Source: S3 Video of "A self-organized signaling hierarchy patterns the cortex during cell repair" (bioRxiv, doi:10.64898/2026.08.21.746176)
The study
The authors use a laser to wound single Xenopus laevis oocytes, film the cell cortex during repair by confocal microscopy, and measure where and when Rho GTPase activity and proteins downstream of Cdc42 appear, using software that averages fluorescence at equal distances from a traced path around the wound.

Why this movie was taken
It describes one downstream Cdc42 target, the actin-nucleating Arp2/3 complex, in a control oocyte. Left panel: cyan is injected bovine Arp2/3 complex labelled with AlexaFluor647; red is eGFP-wGBD, a probe that binds active, GTP-bound Cdc42 (Cdc42-T). Each frame is an average projection of five optical planes 1 µm apart. Right panel: spatially averaged, normalized intensity of both signals (same colours) against distance from the wound center, in microns; 0 at the right is the wound center and more negative values are farther out. Frames are 6.4 s apart, with the clock printed under the graph from 0.0 to 185.6 s; whether 0 s is the exact moment of wounding is not stated. The scale bar length is not given for the movie (20 µm in the paper's figure micrographs).

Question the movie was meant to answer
Do Arp2/3 and active Cdc42 change after a wound, when, and where is each signal relative to the other and to the wound center over time?

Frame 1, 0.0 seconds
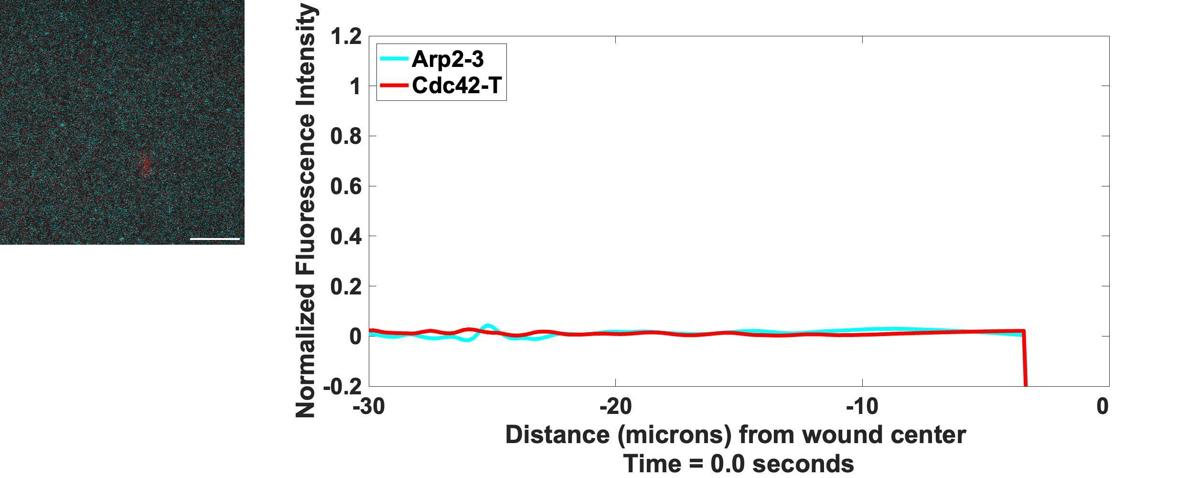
The Xenopus oocyte is a giant single cell, and its plasma membrane rests on a thin actomyosin cortex that must be rebuilt quickly when both are torn. From earlier work in this system, calcium entering through a wound triggers membrane patching by fusing vesicles, and within tens of seconds Rho and Cdc42 become active in concentric zones, Rho inside Cdc42 [PMC6223217]. Rho drives myosin-2 contraction, while Cdc42-GTP can act through N-WASP-type activators to switch on Arp2/3, which nucleates branched actin. Together they build a ring that closes over the hole. The experiment asks whether Arp2/3 accumulates where Cdc42 is active, or at a different place or time.

At present the cortex is essentially at rest. Labelled Arp2/3 is spread diffusely with a few faint puncta, and both radial profiles lie near zero from 30 to about 3.5 µm from the wound center, so neither protein has formed a zone. The one local feature is a small patch in the wGBD channel. With no surrounding ring and no matching Arp2/3, it is more likely an autofluorescent spot or a local clump of probe than a wound response.

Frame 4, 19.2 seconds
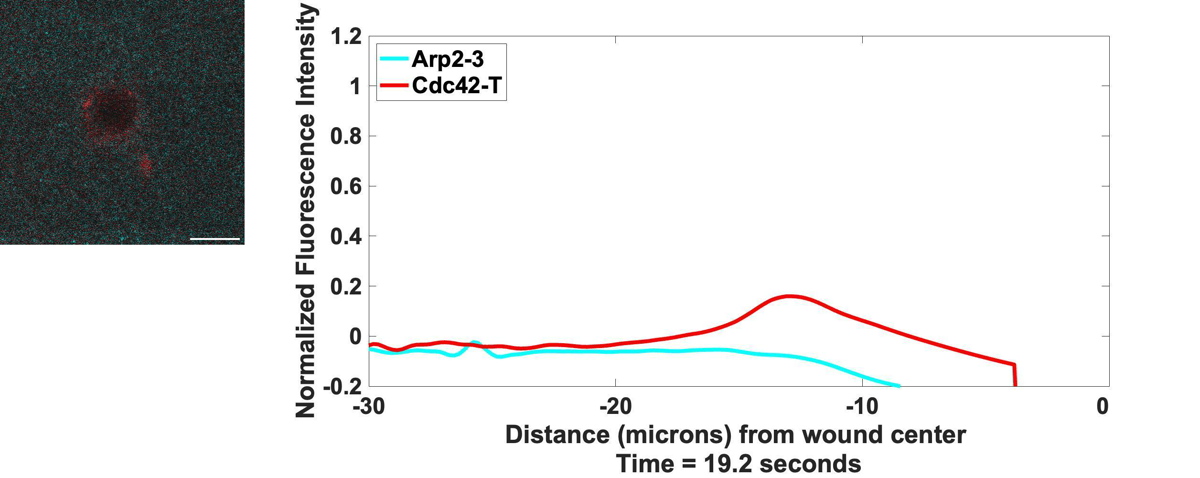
The laser has now wounded the oocyte, so the quiet profiles through 12.8 s were a pre-wound baseline and damage occurred between 12.8 and 19.2 s. Arp2/3 signal drops inside the new hole, falling below −0.2 within about 8.5 µm of the center, as expected if the cortex and its bound Arp2/3 were destroyed or displaced.

Around the edge, wGBD already forms a patchy, weak rim, peaking near 0.16 about 13 µm out. This probably reports the first Cdc42 activation, triggered by calcium influx, although damaged membrane fluorescing in that channel could contribute this early. Arp2/3 shows no matching peak, so its recruitment has not measurably begun. Both signals also dip far from the wound, because the whole field is about 17% dimmer in this one frame; this is not a local response.

The small wGBD-channel patch persists unchanged about 26 µm from the wound center, so the laser did not make it.

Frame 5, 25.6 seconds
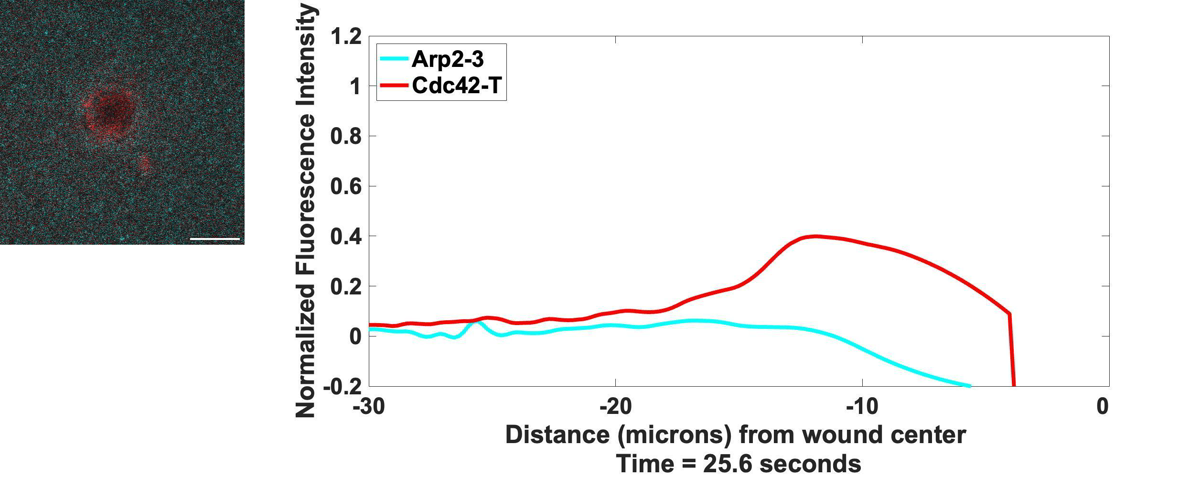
Active Cdc42 is probably now building up quickly around the wound: the wGBD peak more than doubles in 6.4 s, from about 0.16 to 0.40, and lies about 12 µm from the center. The rise far exceeds the roughly 0.08 upward shift of both signals in distant cortex, which is mostly the whole field recovering from the dim wounding frame. Because the rim keeps growing after the laser pulse, fluorescence of damaged membrane is less likely to be its sole cause, though it is not excluded.

The wGBD signal has not resolved into a narrow ring. It also rises across much of the wound interior, still about 0.33 at 8 µm. This may be probe bound to Cdc42-GTP on newly patched membrane, but soluble probe in cytoplasm filling the hole could contribute. In earlier studies, Rho and Cdc42 activity begin broadly and then sort into zones.

Arp2/3 remains depleted in the wound and reaches only about 0.06 near 17 µm. That faint hump barely exceeds the general shift, so there is no clear Arp2/3 counterpart to the wGBD rim.

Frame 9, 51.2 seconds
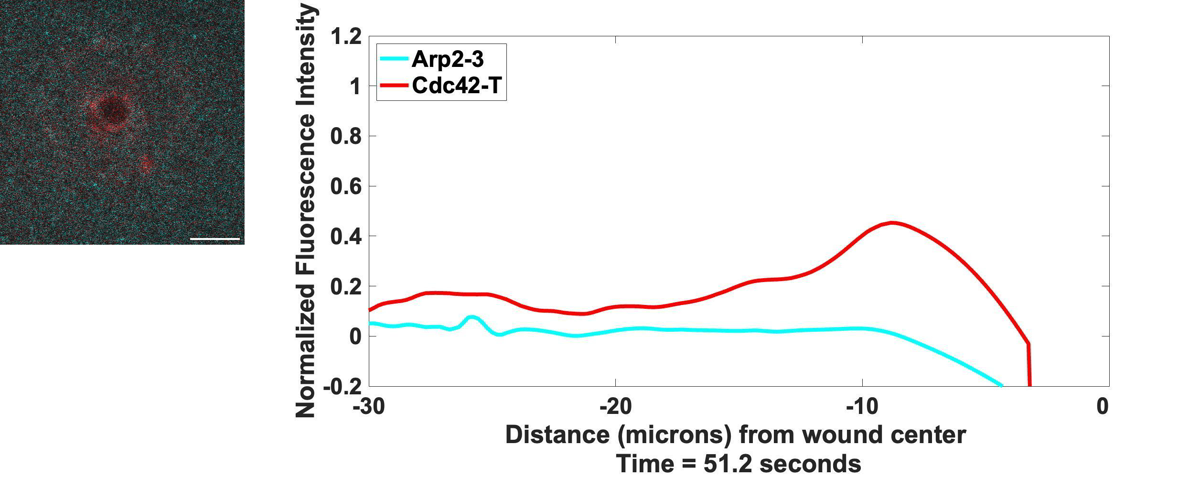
The oocyte is shrinking the hole while a second, wider band of Cdc42 activity starts to appear far outside it. The Arp2/3-depleted hole narrows from about 7 to 5 µm in radius, and the wGBD rim at its edge moves in with it, from about 12 to 8.8 µm from the wound center, roughly 0.12 µm/s. The rim's peak rises only from 0.40 to 0.45, so it is travelling with the hole edge rather than strengthening. Cytoplasm and membrane refilling the hole, or cortex advancing over it, would both fit.

Farther out, beyond a trough near 21 µm, wGBD climbs gradually to about 0.17 at 25–28 µm, and a faint, broken circle can now be made out there. This is probably a new zone of active Cdc42 that is separate from the hole edge.

Arp2/3 stays nearly flat at 0.02–0.04 outside the wound, with at most a trace of gain in the outer band. A small bump in its profile near 26 µm is not evidence of recruitment, because the same bump was there before wounding. The earlier hump near 17 µm faded, so it was not the start of sustained recruitment.

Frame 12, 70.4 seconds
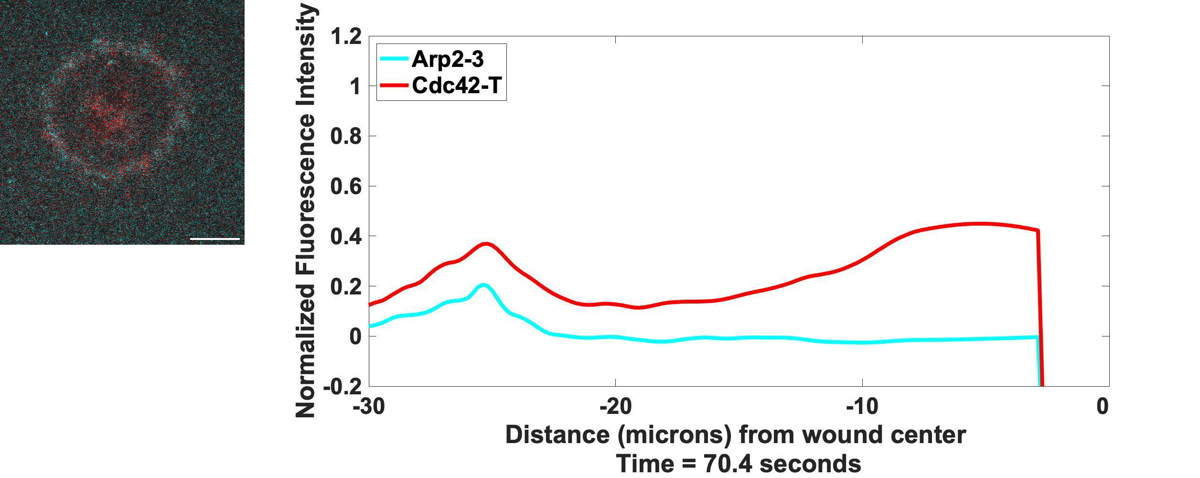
The oocyte is now building a true repair zone, in which active Cdc42 and Arp2/3 rise together in a ring about 25 µm from the wound center. From 51.2 s, wGBD there climbs steadily from 0.17 to 0.37 and Arp2/3 from about 0.08 to 0.20. Because an Arp2/3 bump near 26 µm predates the wound, clear recruitment dates from about 57.6 s, when the signal rises above that bump and a faint Arp2/3 circle appears; active Cdc42 was already detectable there. Their peaks almost coincide and have shifted inward by about 0.5 µm. This fits Cdc42-GTP recruiting Arp2/3 through a WASP-family activator to nucleate branched actin, although co-localization alone does not prove it.

The central hole largely filled between 57.6 and 64.0 s: Arp2/3 depletion almost vanished and wGBD spread over the middle. Patching membrane or returning cytoplasm probably restored the signal. The central wGBD signal has no Arp2/3 peak, so it may be damage-related or nonspecific, or Cdc42 active without its effectors.

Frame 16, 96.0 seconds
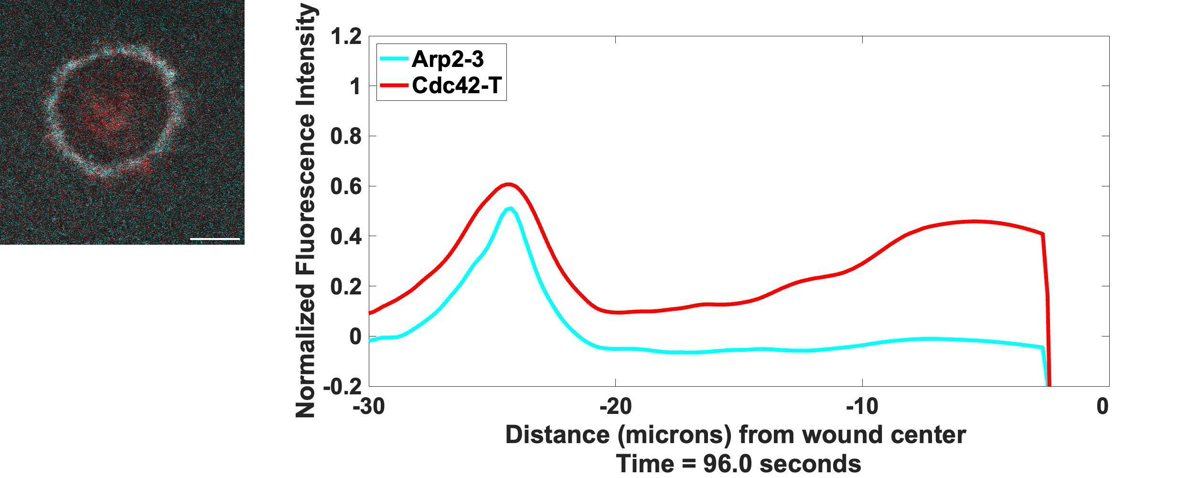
The oocyte is concentrating its repair machinery into a continuous ring, with Arp2/3 now rising proportionally faster than active Cdc42. Over 25.6 s the wGBD peak rises from 0.37 to 0.61 in shrinking steps, while Arp2/3 climbs almost steadily from 0.20 to 0.51. This fits Cdc42-GTP continuing to recruit Arp2/3 after its own activation starts to slow, although the two normalized scales cannot be compared as amounts of protein.

The patchy band has sharpened: the active-Cdc42 zone narrows from about 6 to 4.5 µm at half height, mostly by losing its outer flank. Local activation with inactivation outside it, or inward cortical flow, could do this. Both signals also fall slightly beside the ring, but the far cortex dims by 5–9% as well, so this is no sign that the ring is drawing down nearby Arp2/3. The peaks still coincide, and both move inward only from about 25.3 to 24.3 µm, roughly 0.035–0.04 µm/s, so assembly dominates over closure at this stage.

Central wGBD stays near 0.45 and still recruits no Arp2/3, so the signal there alone does not predict Arp2/3 recruitment; it may not be functional Cdc42 activity.

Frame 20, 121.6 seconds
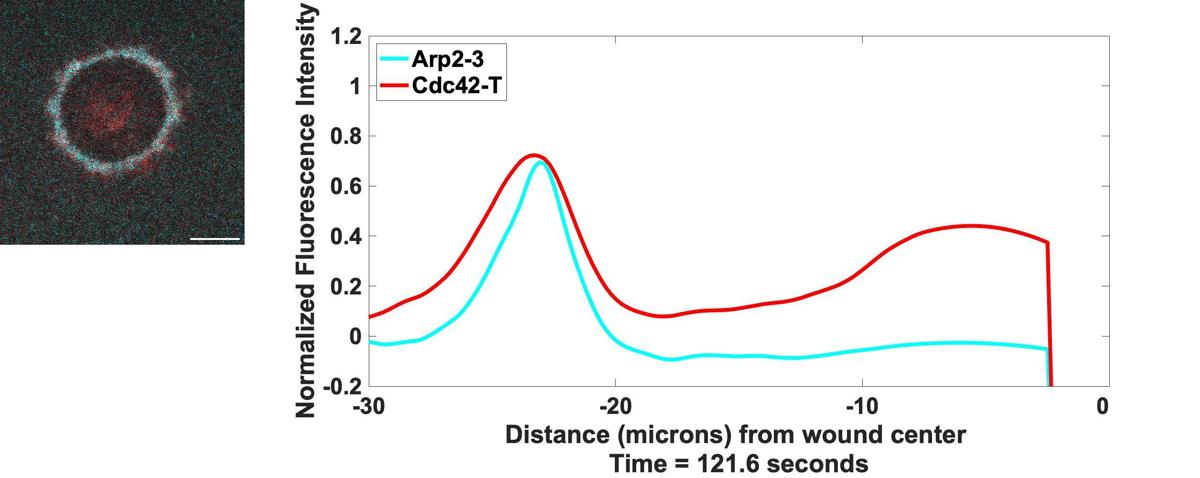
The ring is moving from assembly toward closure. Arp2/3 recruitment is quick until 108.8 s (peak 0.51 to 0.67, about 20% more Arp2/3 around the ring) and then slows; the plotted peak levels off at about 0.70, but the total around the ring still gains another 6%. Active Cdc42 rises more gradually from 0.61 to 0.72. Arp2/3 may be approaching a balance between recruitment and loss as branched actin turns over.

The zone has moved inward by roughly 1.1 µm, slightly faster than before at about 0.04–0.05 µm/s. wGBD falls on the outer flank and rises near 20 µm, so the zone is travelling rather than just brightening. Actomyosin contraction probably helps pull it in, with Cdc42 turned off behind and on ahead, though neither is measured here.

Arp2/3 occupies a narrower band within the Cdc42 zone and, in the last two frames, peaks about 0.2–0.3 µm nearer the wound. This offset is small enough to need confirmation. Central wGBD, near 0.44, still lacks an Arp2/3 partner.

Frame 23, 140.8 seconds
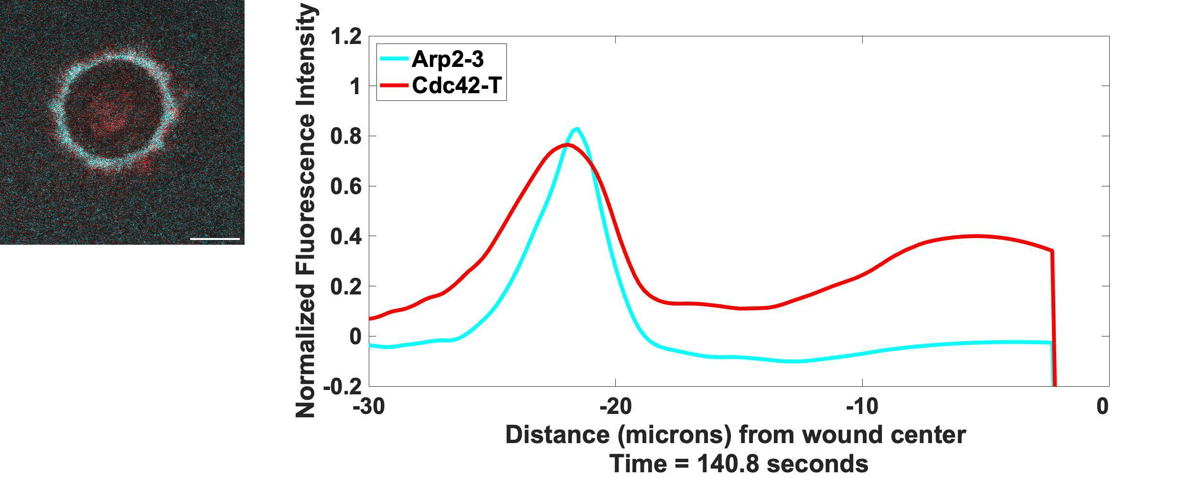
The oocyte is closing the ring faster while still loading Arp2/3 into it. Both zones move inward by about 1.3–1.5 µm, or 0.07–0.08 µm/s, compared with 0.04–0.05 before, consistent with growing actomyosin pull. wGBD rises near 20 µm and falls near 25 µm, so the Cdc42 zone as a whole advances.

Arp2/3 climbs from 0.70 to 0.83, while active Cdc42 gains only about 0.04. The ring's circumference shrinks by only about 6%, and the total Arp2/3 around it still rises, by roughly 4–15% depending on how it is summed, so crowding cannot explain all of the gain; recruitment still outruns loss.

Arp2/3 now peaks about 0.4 µm closer to the wound than active Cdc42 in three successive frames, so the earlier hint of an offset looks real. Active Cdc42 still extends beyond Arp2/3 on both sides, suggesting that another factor, perhaps an activator or existing filaments, focuses Arp2/3 within the zone.

Central wGBD slips from 0.44 to 0.40 without Arp2/3.

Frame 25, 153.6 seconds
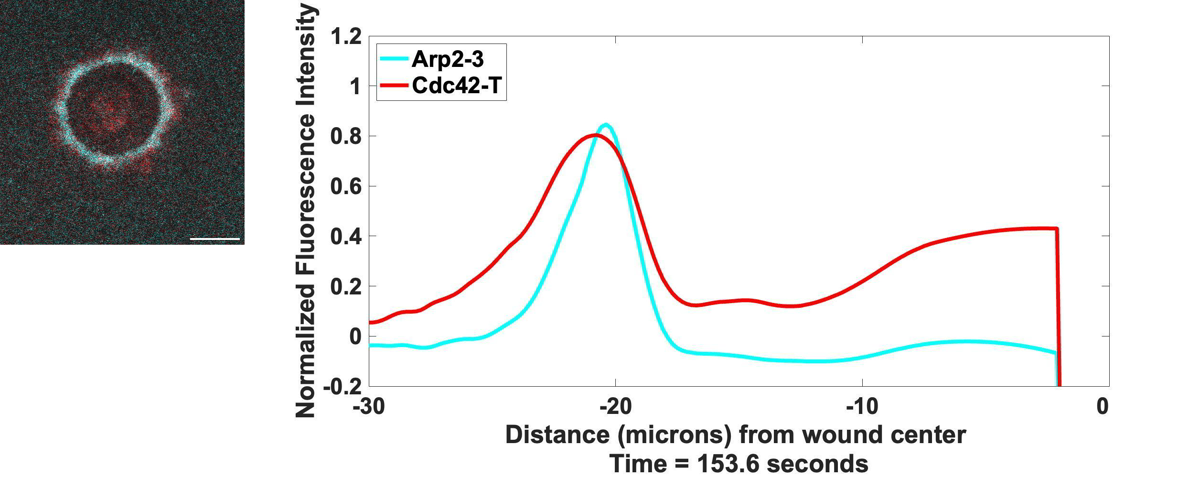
The oocyte is now mostly closing the ring rather than adding to it. Both zones move inward by about 1.2 µm, or 0.09 µm/s, slightly faster than before, while Arp2/3 barely rises (0.83 to 0.845) and active Cdc42 gains about 0.04. The circumference shrinks by 5–6%, so crowding alone would account for the Cdc42 gain and predicts more than the 2% gain of Arp2/3. The total Arp2/3 around the ring has stopped rising and may have slipped by a few percent, so loss as branched actin turns over now roughly matches or slightly exceeds recruitment.

Arp2/3 travels as a band of nearly constant width, which requires its outer edge to clear as its inner edge advances. Transport with contracting cortex or coordinated assembly ahead and disassembly behind would both fit. Active Cdc42 keeps a longer outer tail, perhaps because its inactivation lags there. Arp2/3 still peaks closer to the wound by 0.2–0.4 µm.

Central wGBD reads 0.40–0.43 without Arp2/3; the slight uptick is within frame-to-frame scatter.

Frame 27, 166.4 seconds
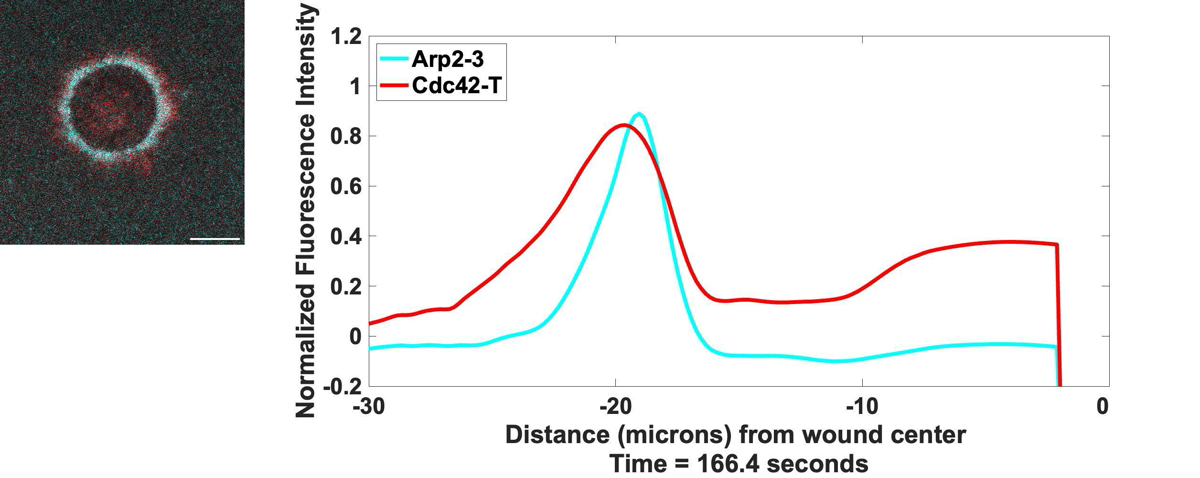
The oocyte keeps closing the ring, and Arp2/3 is separating further from the rear of the Cdc42 zone. The Arp2/3 peak moves inward by about 1.35 µm, just over 0.1 µm/s, while the active-Cdc42 peak moves about 1.15 µm. Their offset grows from 0.4 to about 0.6 µm in both new frames.

The difference lies mainly at the trailing side. The inner edges of both zones and the outer edge of Arp2/3 advance about 1.3–1.4 µm, but the outer edge of active Cdc42 advances only about half as far. One wGBD patch left outside the ring was there before wounding and has not moved with it, but the lag remains when that sector is left out. Cdc42 is probably inactivated more slowly there than Arp2/3 is cleared, so Cdc42-GTP alone does not seem to keep Arp2/3 in place. In earlier work on this oocyte, active Cdc42 was lost throughout its zone rather than chiefly at the rear, possibly by RhoGDI extraction [PMC6910828], so nothing there would clear the rear especially fast.

Both peaks rise by only about 0.04, to 0.89 and 0.84; with circumference down 5–7%, crowding could explain this without net recruitment. Central wGBD slips to about 0.38, continuing a slow decline from about 0.44 near 120 s, still without Arp2/3.

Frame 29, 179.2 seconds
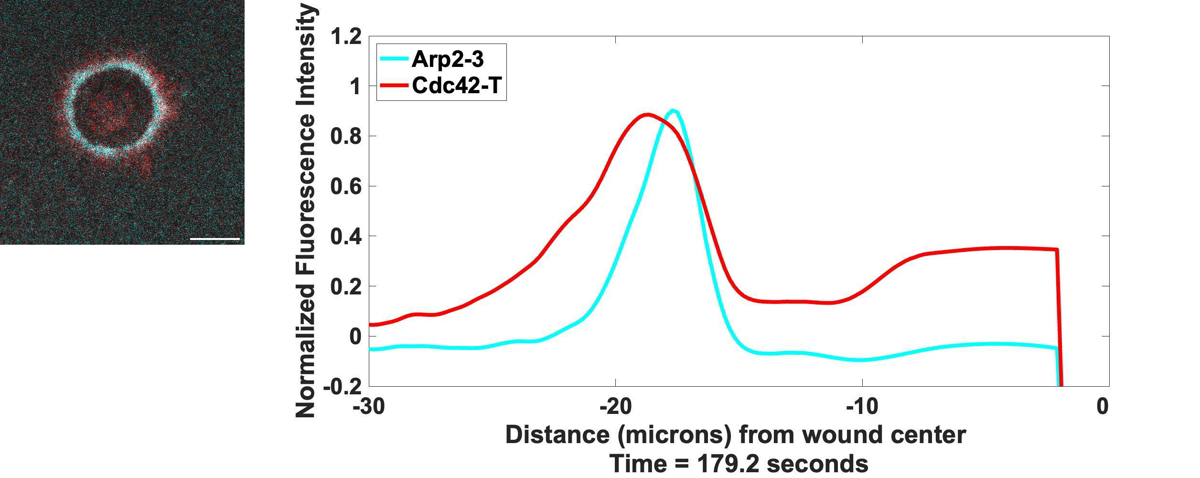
The oocyte keeps closing the wound at a steady pace, and Arp2/3 is probably leaving the ring slightly faster than it joins. The Arp2/3 peak moves inward about 1.4 µm (0.11 µm/s), to 17.7 µm, and its band keeps its width, but the peak rises only from 0.89 to 0.90. Since circumference falls about 7%, conserved Arp2/3 would have concentrated more, and the total around the ring slips by roughly 2–5%. Arp2/3 signal in distant cortex holds steady over the same time, so turnover of branched actin is a likelier reason than bleaching.

The active-Cdc42 zone broadens instead. Its inner edge advances about as far as Arp2/3, but its outer edge moves only about two-thirds as far. This supports slow Cdc42 inactivation at the rear.

The peak offset reaches roughly 1 µm, yet active Cdc42 has a shoulder at the Arp2/3 peak and remains high there (about 0.83). Arp2/3 is therefore concentrated toward the front of the Cdc42 zone, not outside it. Central wGBD still lacks Arp2/3.

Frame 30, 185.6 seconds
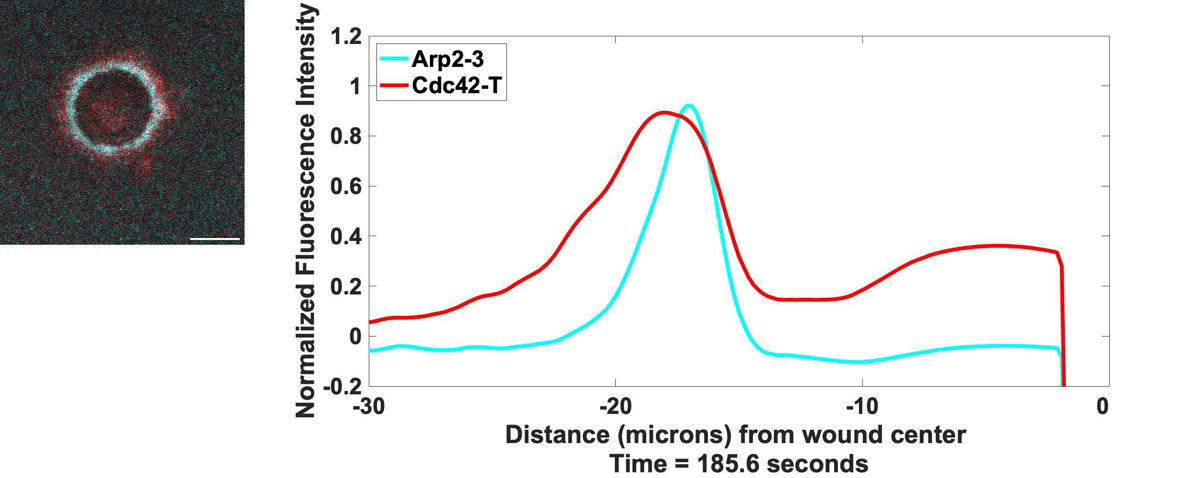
The oocyte carries on closing the ring at the same pace. In 6.4 s both peaks move inward by about 0.65–0.7 µm (0.1 µm/s), leaving Arp2/3 at about 17.0 µm and active Cdc42 at 18.0 µm, so their 1 µm offset holds instead of growing. The rear of the Cdc42 zone still lags, moving about 0.45 µm against 0.7 µm for the front, while Arp2/3 keeps its width. Arp2/3 rises only to 0.92, about 2%, though circumference falls 4%, so turnover probably still balances or slightly outweighs recruitment.

Over the movie, Cdc42 activity and Arp2/3 build up nearly together at about 25 µm, then Arp2/3 focuses toward the front of a broader Cdc42 zone as closure speeds up threefold. Cdc42-GTP may start recruitment, but something else, perhaps local activators or filament transport, must shape Arp2/3's position. Central wGBD never gained Arp2/3, and filming ends before the wound closes.

